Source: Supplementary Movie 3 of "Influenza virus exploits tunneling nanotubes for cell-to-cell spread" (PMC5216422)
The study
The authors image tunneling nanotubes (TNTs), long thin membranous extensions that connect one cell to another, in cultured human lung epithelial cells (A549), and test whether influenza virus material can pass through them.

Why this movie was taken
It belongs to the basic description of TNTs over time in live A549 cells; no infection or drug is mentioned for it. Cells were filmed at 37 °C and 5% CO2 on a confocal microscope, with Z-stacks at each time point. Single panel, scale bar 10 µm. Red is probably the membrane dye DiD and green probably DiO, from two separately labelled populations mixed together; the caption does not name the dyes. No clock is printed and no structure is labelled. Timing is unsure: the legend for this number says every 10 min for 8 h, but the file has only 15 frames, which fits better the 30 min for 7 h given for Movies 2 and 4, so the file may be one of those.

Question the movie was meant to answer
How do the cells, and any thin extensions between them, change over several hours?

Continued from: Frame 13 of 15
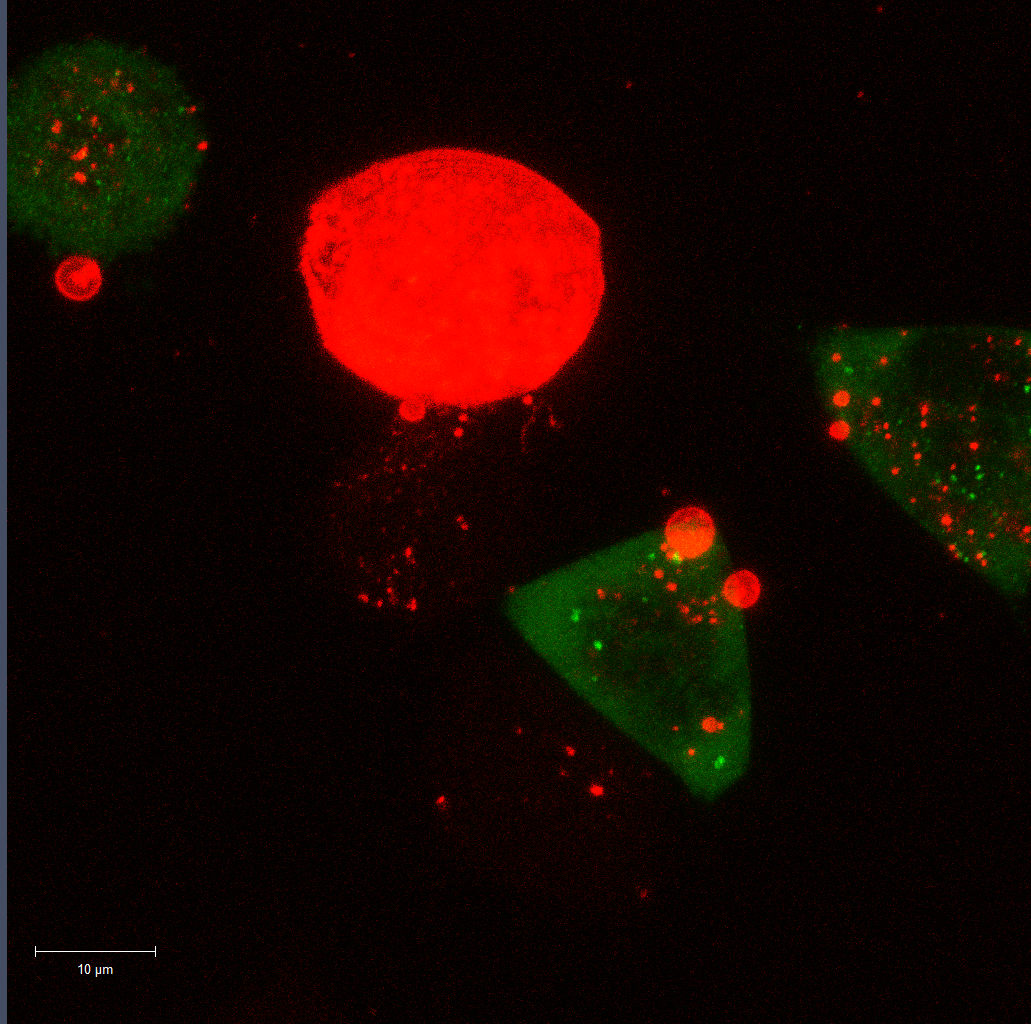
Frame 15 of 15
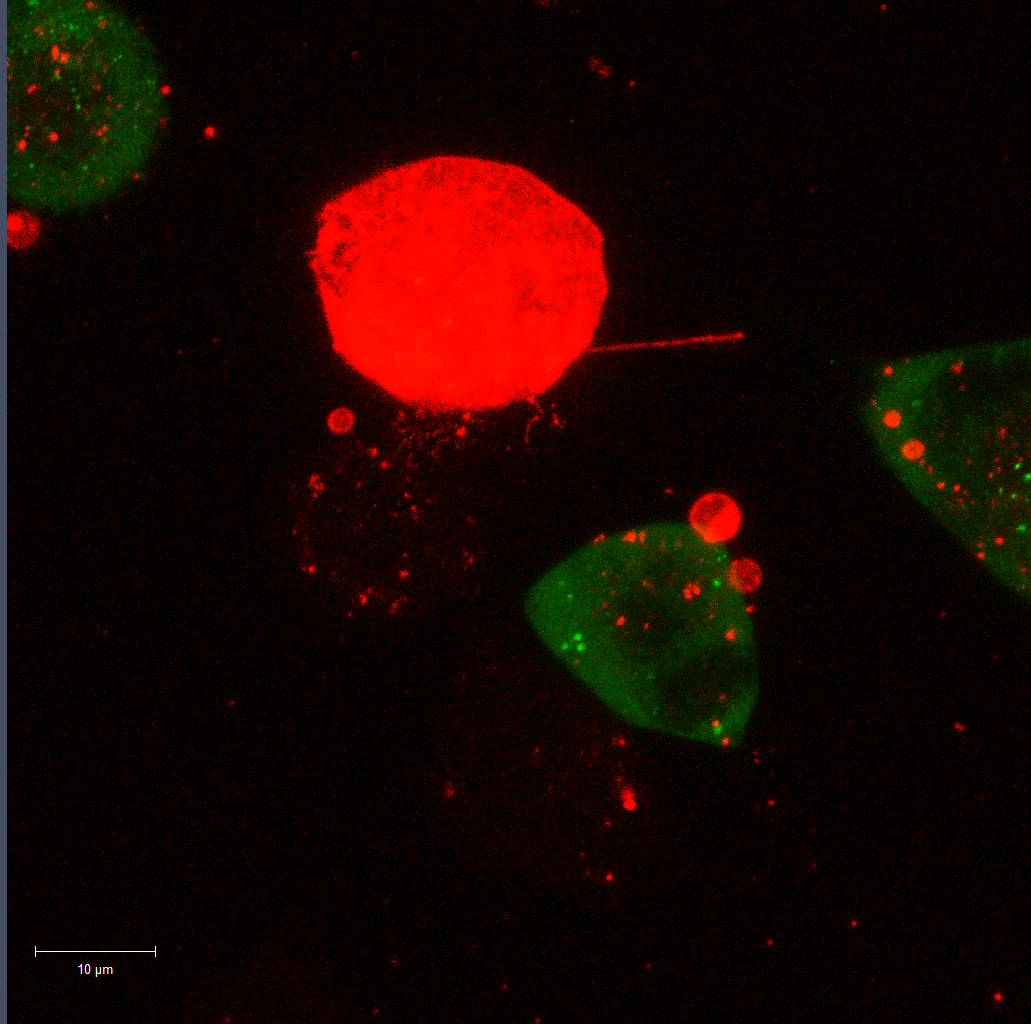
The DiD cell now bears a new straight process, absent one frame earlier, about 13 µm long and pointing toward the DiO cell with the sphere pair. Its small bulbous tip ends about 10 µm short of that cell's body, but a faint DiO-positive fan, probably retraction fibres and membrane the DiO cell left as it withdrew, reaches back to the tip. Contact with that remnant is possible though unproven, and no continuous bridge is visible. The straightness suggests an actin-supported protrusion, perhaps a filopodium-like nanotube precursor; a surviving tether entering the imaged depth, or a bridge that parted as the cells separated, is also possible. The DiD cell body barely moved, while the DiO cell's edge withdrew about 6 µm in the last interval.

A 2 µm DiD sphere that touched the DiD cell's edge now lies several micrometres away, consistent with bleb shedding as the source of such bodies, though its attachment was unproven. The brush is clearer again, so its earlier thinning was not all breakage. The branched thread is still in place as the faint neighbour moves on.

The lower DiO cell rounded its corners; its larger sphere is now mostly outside, while the smaller one still straddles the edge. This weakens my engulfment reading for the larger one. The sphere pair on the withdrawing cell moved just inside its outline, either internalised or carried on top.

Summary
The paper's Movie 2 contains the same DiD images and is listed as 30 min per frame for 7 h, so times here use 30 min. A549 cells can link through nanotubes, thin membrane extensions that in other work usually contain actin. One bright, probably DiD-loaded cell made every long extension that reached another cell here; a rounded DiO cell made only short, faint ones pointing elsewhere. At the start the DiD cell reached two DiO cells and perhaps a faint DiD neighbour; these links were lost by frames 2 to 3 (0.5–1 h), leaving membrane bodies at a neighbour. It then blebbed, raising a bleb about 14 µm wide in frame 5 (2 h) that was gone by frame 6 (2.5 h), probably because its cortex was rebuilt. Throughout, the faint DiD neighbour crawled about 35 µm, passing between the DiD cell and the lower DiO cell. A branched thread and then a brush of probable retraction fibres appeared at the DiD cell's edge (frames 8–10, 3.5–4.5 h). A taut thread about 20 µm long joined a DiO cell in frame 10 (4.5 h), after an incomplete strand in frame 9, but was not visible in frame 11 (5 h). A straight process about 13 µm long appeared in frame 15 (7 h), ending short of that cell but at the faint trail it had left. Meanwhile, DiD spheres gathered on the DiO cells, which kept changing shape.

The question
The movie answers partly. The cells stay active for the whole recording, blebbing, rounding, spreading and crawling, while long extensions between them come and go. Frame 1 shows the initial links, frames 2 and 3 their loss, frames 9 to 11 a bridge appearing then absent, and frame 15 a new process with no visible bridge. Visible bridges therefore look short-lived here, at least around this one cell. In other work nanotubes form either by outgrowth or as touching cells move apart (PMC13237313); this movie cannot tell which, because the interval is long and threads may leave the imaged depth. The brief touch with the rounded DiO cell in frame 10 left no visible thread. Light may matter for the losses: in the paper's Movie 4, described as high laser power, a bridge thins and breaks while its cells keep their shape. Nor does this movie show whether any thread is a nanotube with an open channel: no cargo was tracked, and DiD puncta were already inside DiO cells in frame 1.

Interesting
1. The DiD cell recovers from a giant bleb and later extends a new process, so large-scale blebbing need not mean death. Its outline also widens from about 19 to 24 µm, through swelling or flattening. Recovery is fairly certain, its cause unknown. Live actin and myosin reporters, a death dye, volume measurement and lower light doses would test this.

2. DiD spheres 2–4 µm wide collect on DiO cells, and some move with them. Shed blebs or broken extension tips could carry membrane between cells without a channel. Adhesion is likely; origin and uptake are uncertain, since one apparent engulfment largely followed the cell's own spreading and then reversed. Faster 3D imaging, a surface-quenchable label and uptake inhibitors could distinguish these.

3. The branched thread stays within about 1 µm from frame 8 to frame 15 while the DiD cell shifts and the faint neighbour crawls out from beneath it, outlasting the bridge. It is probably a retraction fibre anchored to the dish. In other migrating cells such fibres carry vesicles about 2 µm wide, called migrasomes (PMC11473597); whether the beads and spheres here are related is speculative. Electron microscopy, integrin and tetraspanin labels, and differently dyed neighbours would test anchorage, identity and ownership.

